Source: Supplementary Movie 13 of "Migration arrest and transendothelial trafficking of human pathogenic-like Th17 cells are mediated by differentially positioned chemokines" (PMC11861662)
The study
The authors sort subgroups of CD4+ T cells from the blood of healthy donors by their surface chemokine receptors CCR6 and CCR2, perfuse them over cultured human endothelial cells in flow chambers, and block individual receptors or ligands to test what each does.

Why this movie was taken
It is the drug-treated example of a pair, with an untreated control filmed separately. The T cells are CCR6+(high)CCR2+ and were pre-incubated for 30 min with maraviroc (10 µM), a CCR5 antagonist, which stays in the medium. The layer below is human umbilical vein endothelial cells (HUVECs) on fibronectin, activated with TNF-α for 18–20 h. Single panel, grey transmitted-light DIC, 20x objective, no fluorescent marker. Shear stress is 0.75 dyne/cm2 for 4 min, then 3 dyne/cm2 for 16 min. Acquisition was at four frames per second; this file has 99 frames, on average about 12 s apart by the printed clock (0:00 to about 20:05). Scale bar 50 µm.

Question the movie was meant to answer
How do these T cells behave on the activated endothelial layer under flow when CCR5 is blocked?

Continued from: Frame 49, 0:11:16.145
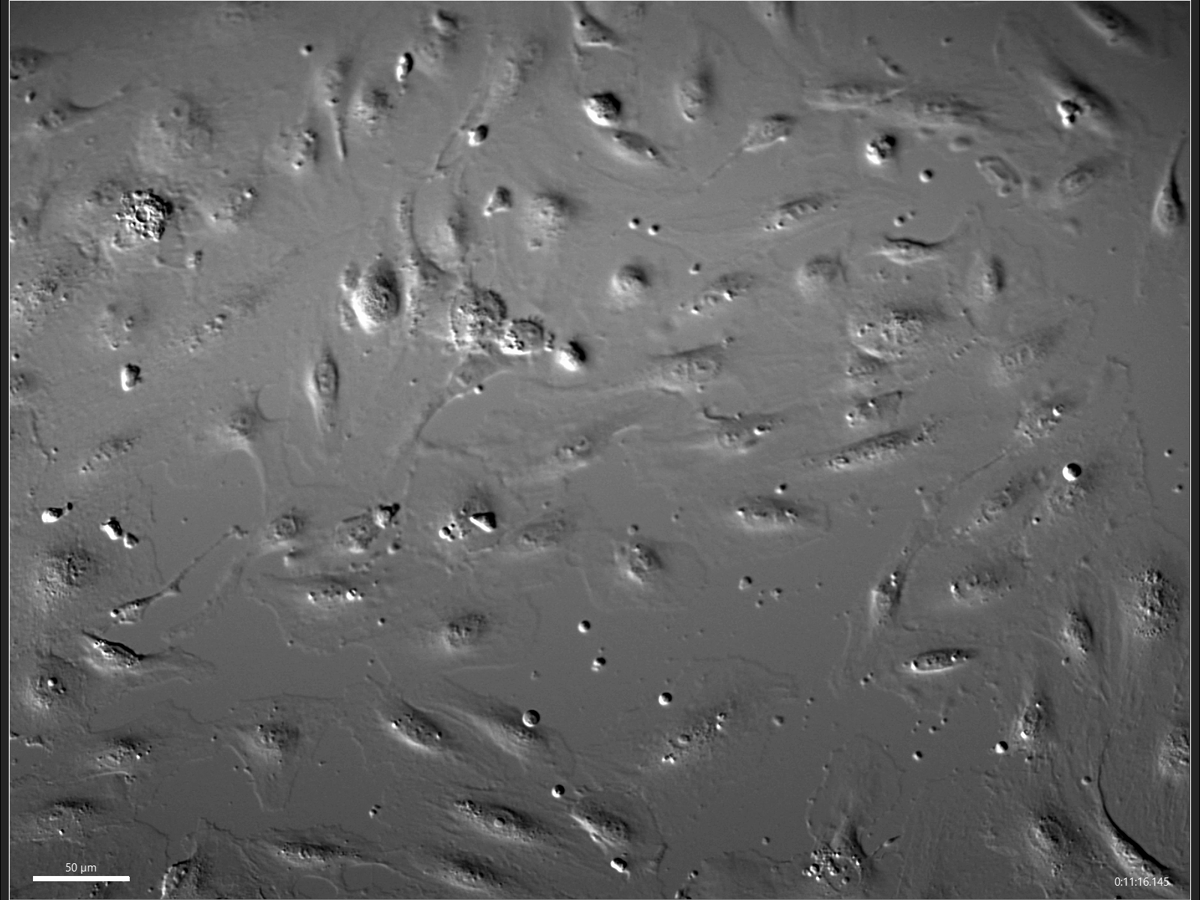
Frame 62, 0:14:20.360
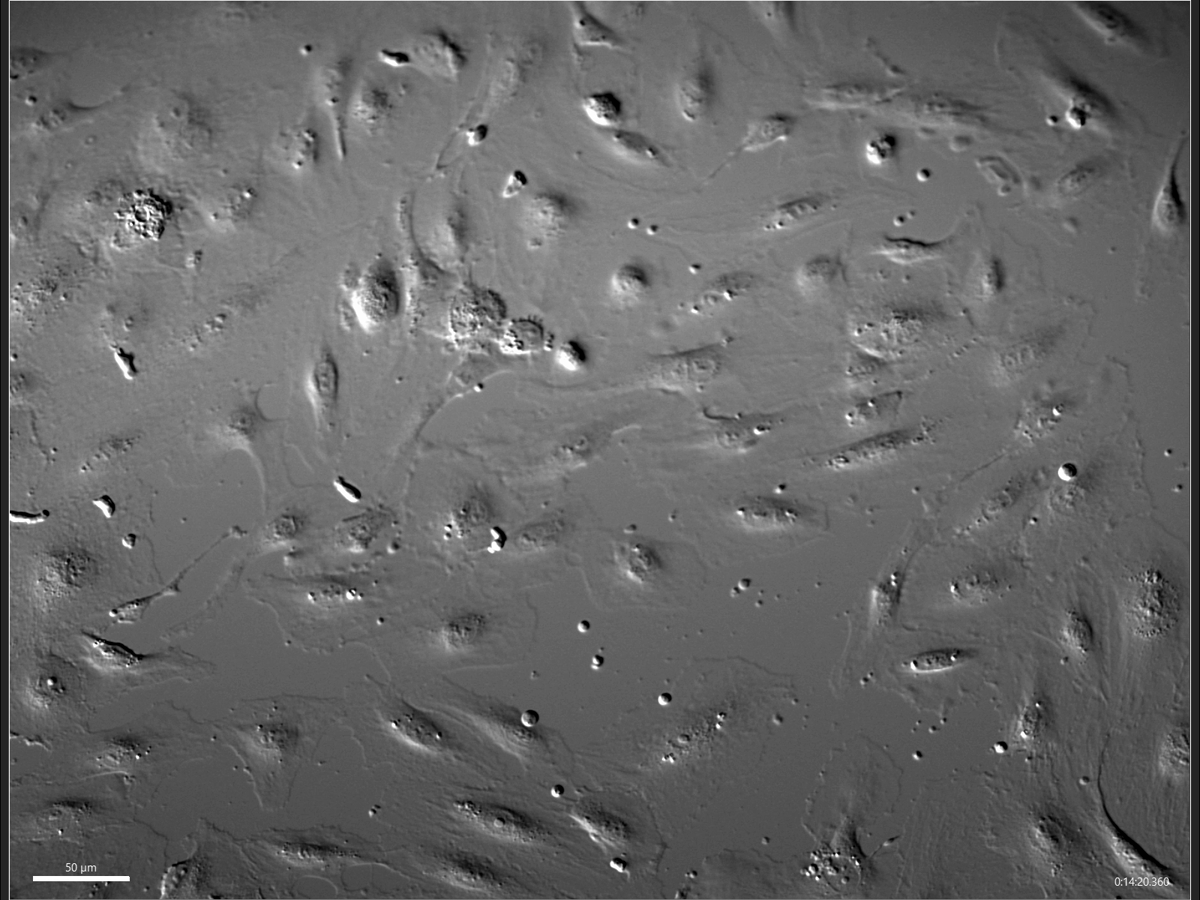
The T cell that probably crossed is now moving beneath the HUVEC near the top of the layer. Its soft outline shifts about 15–20 µm upstream along the border of the endothelial nucleus, and around 12–13 min it nearly merges with the nuclear relief, which changes shape beside it. It does not regain a raised rim, as a cell merely flattened on top should when it moves on, so this strengthens the case for transmigration.

The other retained T cells stay in sustained crawling on the surface. The partner that looked lobed and low against a HUVEC first rounds up, then stretches into a smooth, high-relief rod and migrates about 24 µm away, downstream and across the flow. My suggestion of early transmigration there now looks wrong: it had probably only flattened or probed the surface.

The other former partner elongates and advances roughly 15 µm, partly upstream, then shortens into a lobed body. One early crawler stretches out at the downstream edge of the view. Its neighbour moves about 13 µm across the flow, leaving the small fixed body it had been touching, which has lain there since time zero and is debris rather than a shed fragment. Such varied headings fit integrin-supported, actomyosin-driven searching more than dragging by shear.

A round cell upstream creeps only 2–3 µm downstream without polarizing.

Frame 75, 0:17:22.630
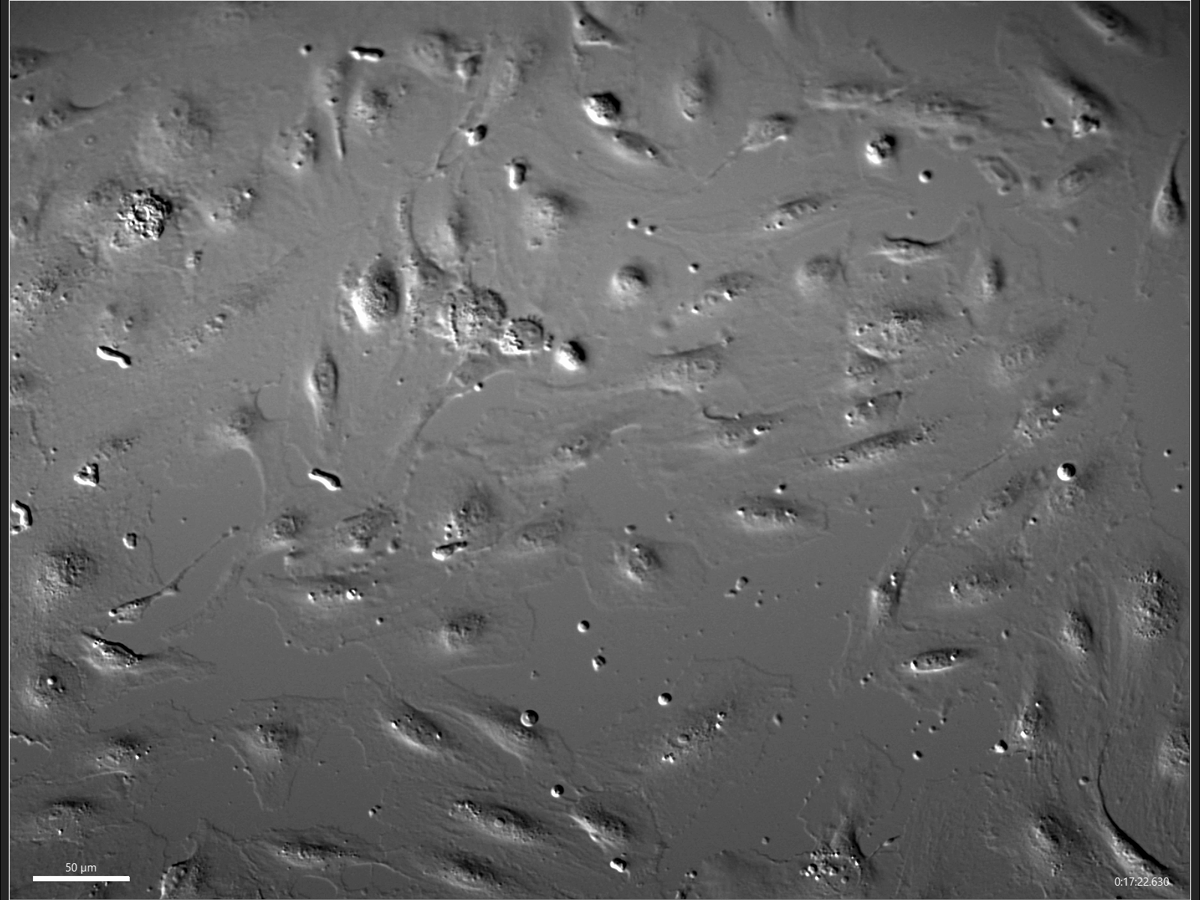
Crawling continues under 3 dyne/cm² with CCR5 blocked, and this time most of the moving surface T cells drift the same way. The former partner that had shortened into a lobed body turns back, stretches into a slim rod along a HUVEC nucleus and travels about 23 µm downstream (7–8 µm/min). The rod-shaped partner, an early crawler and the T cell near the top of the layer each move 13–17 µm with a downstream component. That weakens my emphasis on varied headings. Repeated reshaping still argues for actomyosin-driven crawling, with shear perhaps biasing direction.

The probably transmigrated cell behaves differently. It moves only about 12 µm, upstream and across, away from the HUVEC nucleus toward a neighbouring HUVEC's edge, and stays soft and low throughout. A cell beneath the endothelium would be shielded from flow, which may explain why it does not share the downstream drift.

The T cell left of the granular cluster mainly reorients and elongates, moving only about 6 µm, while the downstream-edge cell contracts into a lobed form. The round upstream cell barely moves, so adhesion without polarization persists. The cell along the nucleus keeps a sharp outline, so narrowing or probing explains it as well as early crossing.

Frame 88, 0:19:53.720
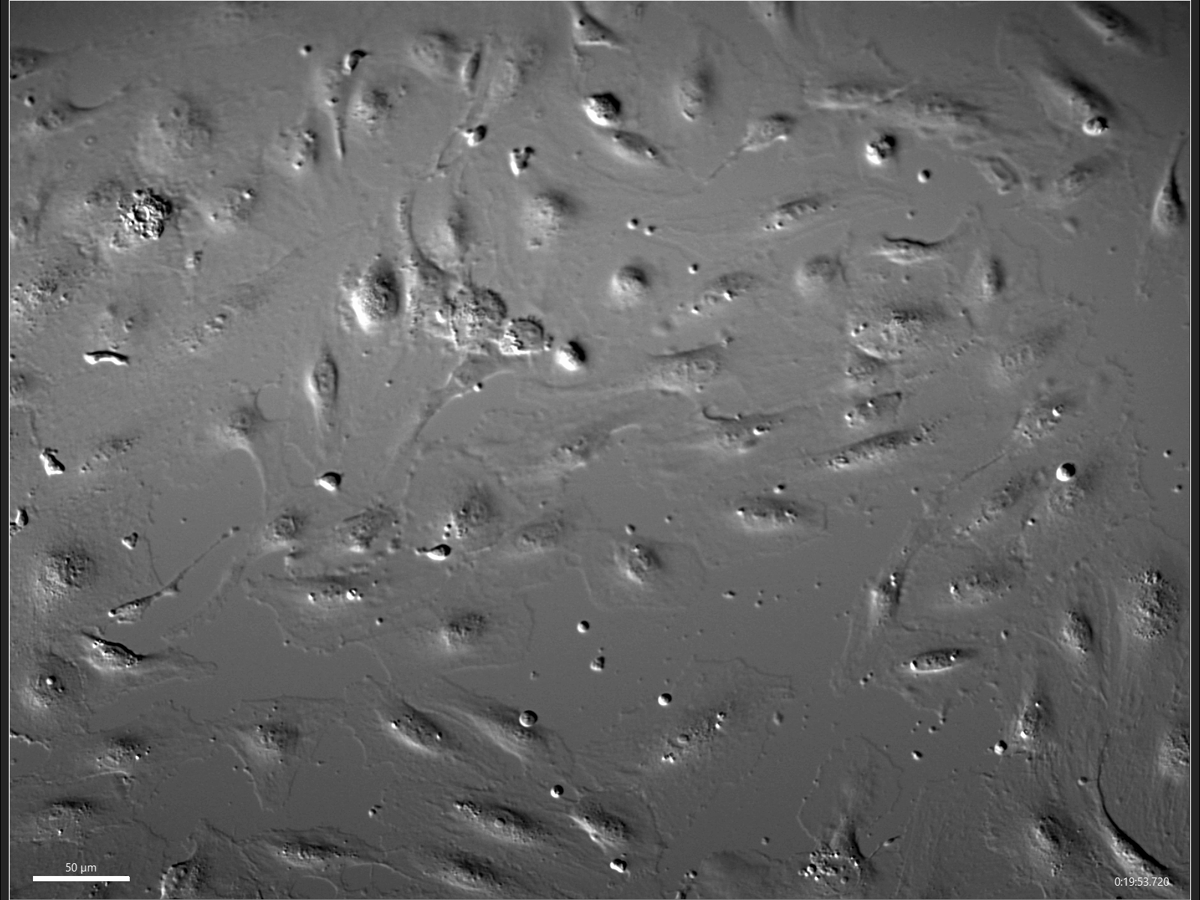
A second T cell now begins to lose its relief, while the rest crawl on at 3 dyne/cm². The rod near the top of the layer bends sharply from about 19:00, sends a thin, low-relief part toward a HUVEC and keeps only a short raised rear with a fine tail. By 19:53 its contrast has fallen by about a quarter. This resembles the start of the earlier probable crossing, but flattening can still reverse.

The first low-relief T cell stretches into a slim spindle between two HUVECs and then hardly moves. It has stayed soft and flat for ten minutes, so I now think it very probably crossed and came to rest under the layer.

Several surface cells have switched from elongation to contraction. The rod-shaped former partner shortens into a compact, tapered body within roughly half a minute, then moves little. The other partner draws away from the HUVEC nucleus, about 8 µm downstream, and shortens, still in high relief; this favours probing over early crossing there. The early crawler still fully in view covers about 20 µm downstream (roughly 8 µm/min), while the cell left of the granular cluster lengthens but barely moves. Such unsynchronized cycles fit actin-driven extension and myosin contraction, with integrin release limiting progress.

With CCR5 blocked, arrest, crawling and probably at least one crossing have still occurred.

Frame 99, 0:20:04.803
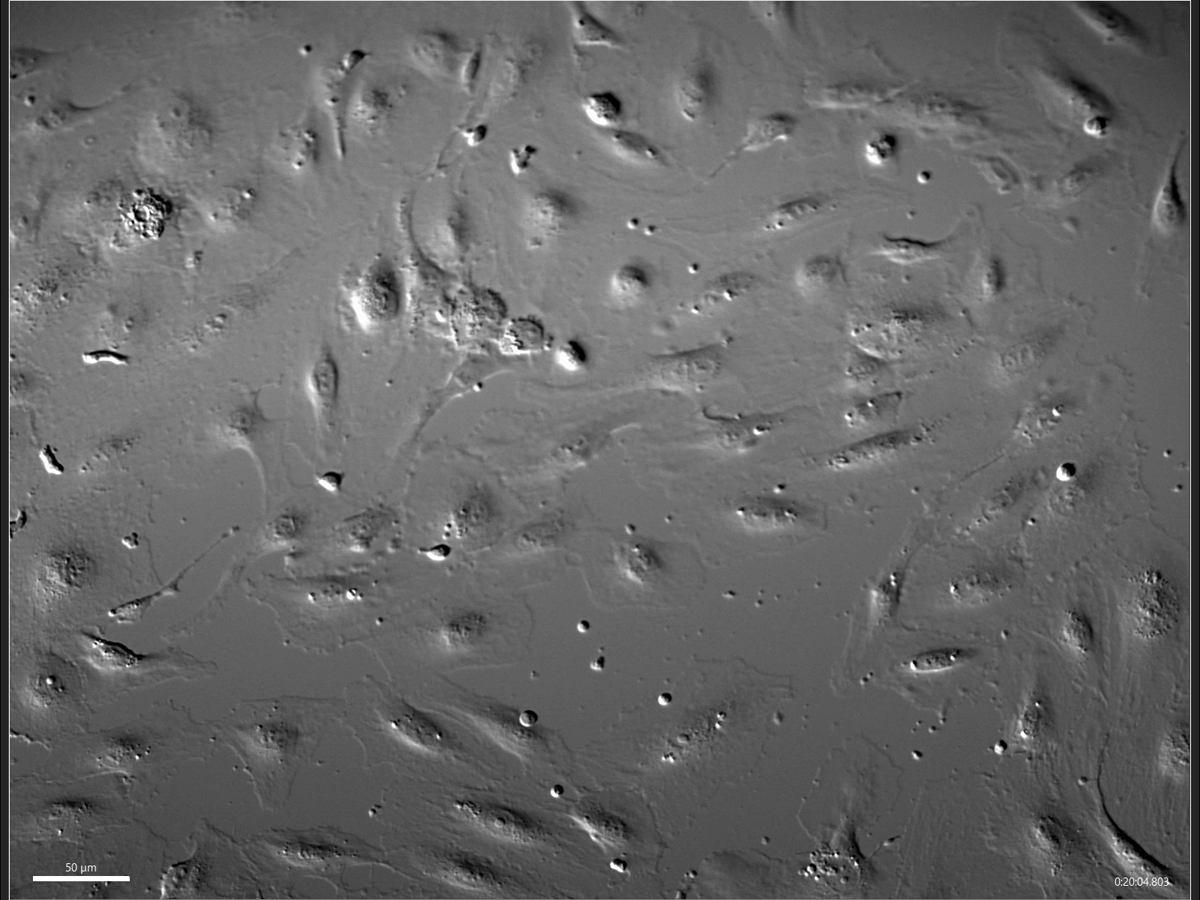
Only one cell changes much in these last 11 s, too short for a T cell crawling at 8 µm/min to cover more than about 1.5 µm. The bent T cell near the top of the layer keeps losing relief: its bright rim fades by roughly 15% and its thin part broadens while the short raised rear holds on. It is probably either passing beneath the HUVEC or flattening against it, and the film stops before this can be decided. The first low-relief cell stays a soft spindle, as expected if it lies under the layer.

The early crawler still fully in view draws its lobed outline into a slimmer, smoother rod and shifts about 1–2 µm, so it is probably re-extending through actin-driven protrusion. The T cell at the downstream edge also reshapes slightly. The two former partners and the cell left of the granular cluster hold position, and no retained T cell visibly detaches at 3 dyne/cm².

Most retained T cells therefore end the run on the surface in sharp DIC relief, with one probably beneath it and one perhaps entering. CCR5 blockade does not abolish crossing here. In related CD8 T cells, maraviroc left crossing numbers unchanged but lengthened the wait between crawling and crossing (PMC5869018); such a delay would fit this movie, but only the untreated control and counts can test it.

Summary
TNF-α-activated HUVECs present adhesion molecules and chemokines. T cells slow on selectins and VCAM-1, arrest when chemokine signals activate integrins, then polarize, crawl and may cross. Here CCR5 is blocked. T cells arrived after about half a minute, and until 3:02 capture roughly balanced loss under low shear, with a few cells retained. After the step to 3 dyne/cm² at 4 min, about ten T cells remained at 4:26. Two had already changed shape and moved upstream, so activation did not wait for high shear. Others converted late: by 8:12 a cell that had crept under low shear and both partners of a touching pair had changed shape or separated. From 11:16 most retained cells crawled, often at 4–8 µm/min, through cycles of elongation and contraction that fit actin protrusion and myosin retraction. Headings varied at first; downstream movement was commoner by 17:22. One T cell beside a HUVEC nucleus near the top of the layer followed another course. It sat round from before 2 min, pushed out a low-relief front at about 7:02, was wholly flat and soft by 9:51, and stayed so to the end while moving along the nucleus. That is probably transmigration. A second cell nearby began to lose relief from about 19:00. The others kept sharp relief at 20:04, and at least one remained round.

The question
With CCR5 blocked, some of these T cells still capture, arrest, resist 3 dyne/cm², polarize and crawl: 3:02 shows retention, 4:26 survival of the shear step, and 8:12 to 19:53 migration. At least one probably crosses, between 7:02 and 9:51, and one more is undecided at the end; two other suspected crossings, at 11:16 and 17:22, were better explained by surface probing. So CCR5 is not strictly needed for any step, if maraviroc blocks it fully. In the paired untreated film, at least two T cells lose relief by the same sequence, one by about 5:28 and one by about 12:58, so crossing looks alike in both. Whether crossing is rarer or later with maraviroc cannot be told from one field each. In CCR2+ CD8 MAIT cells in a similar assay, maraviroc did not change crossing numbers but lengthened the time from crawling to crossing, whereas a CCR2 antagonist reduced crossing (PMC5869018). The movie answers only partly; counts and arrest-to-crossing times across donors are needed.

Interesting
First, one upstream round cell creeps about 17 µm downstream between 3:02 and 3:58, before the shear step, then about 8 µm over the next ten minutes and under 1 µm after 14:20. It forms a brief upstream point after the step but never polarizes fully. Adhesion may strengthen without the signal for polarity, or the cell may be unhealthy. Moderately sure; test with integrin-activation reporters, calcium imaging and a viability dye.

Second, retained crawlers lie mostly in the downstream part of the view, while the gap-rich centre holds almost none. HUVECs may differ locally in ligands, or exposed fibronectin may capture poorly under flow. Low confidence with so few cells; map E-selectin, VCAM-1 and bound chemokine in the same field, and repeat on confluent layers.

Third, flattening takes two forms. A cell against an upstream HUVEC and another upstream of the large endothelial nucleus flatten for minutes and then regain a raised, sharp outline, while the cell beside the nucleus near the top loses its rim for good. The first may be probing that fails and the second completed crossing, so loss of relief should be scored only when it lasts. Moderately sure; confirm with labelled T cells, a junction marker and confocal sections.

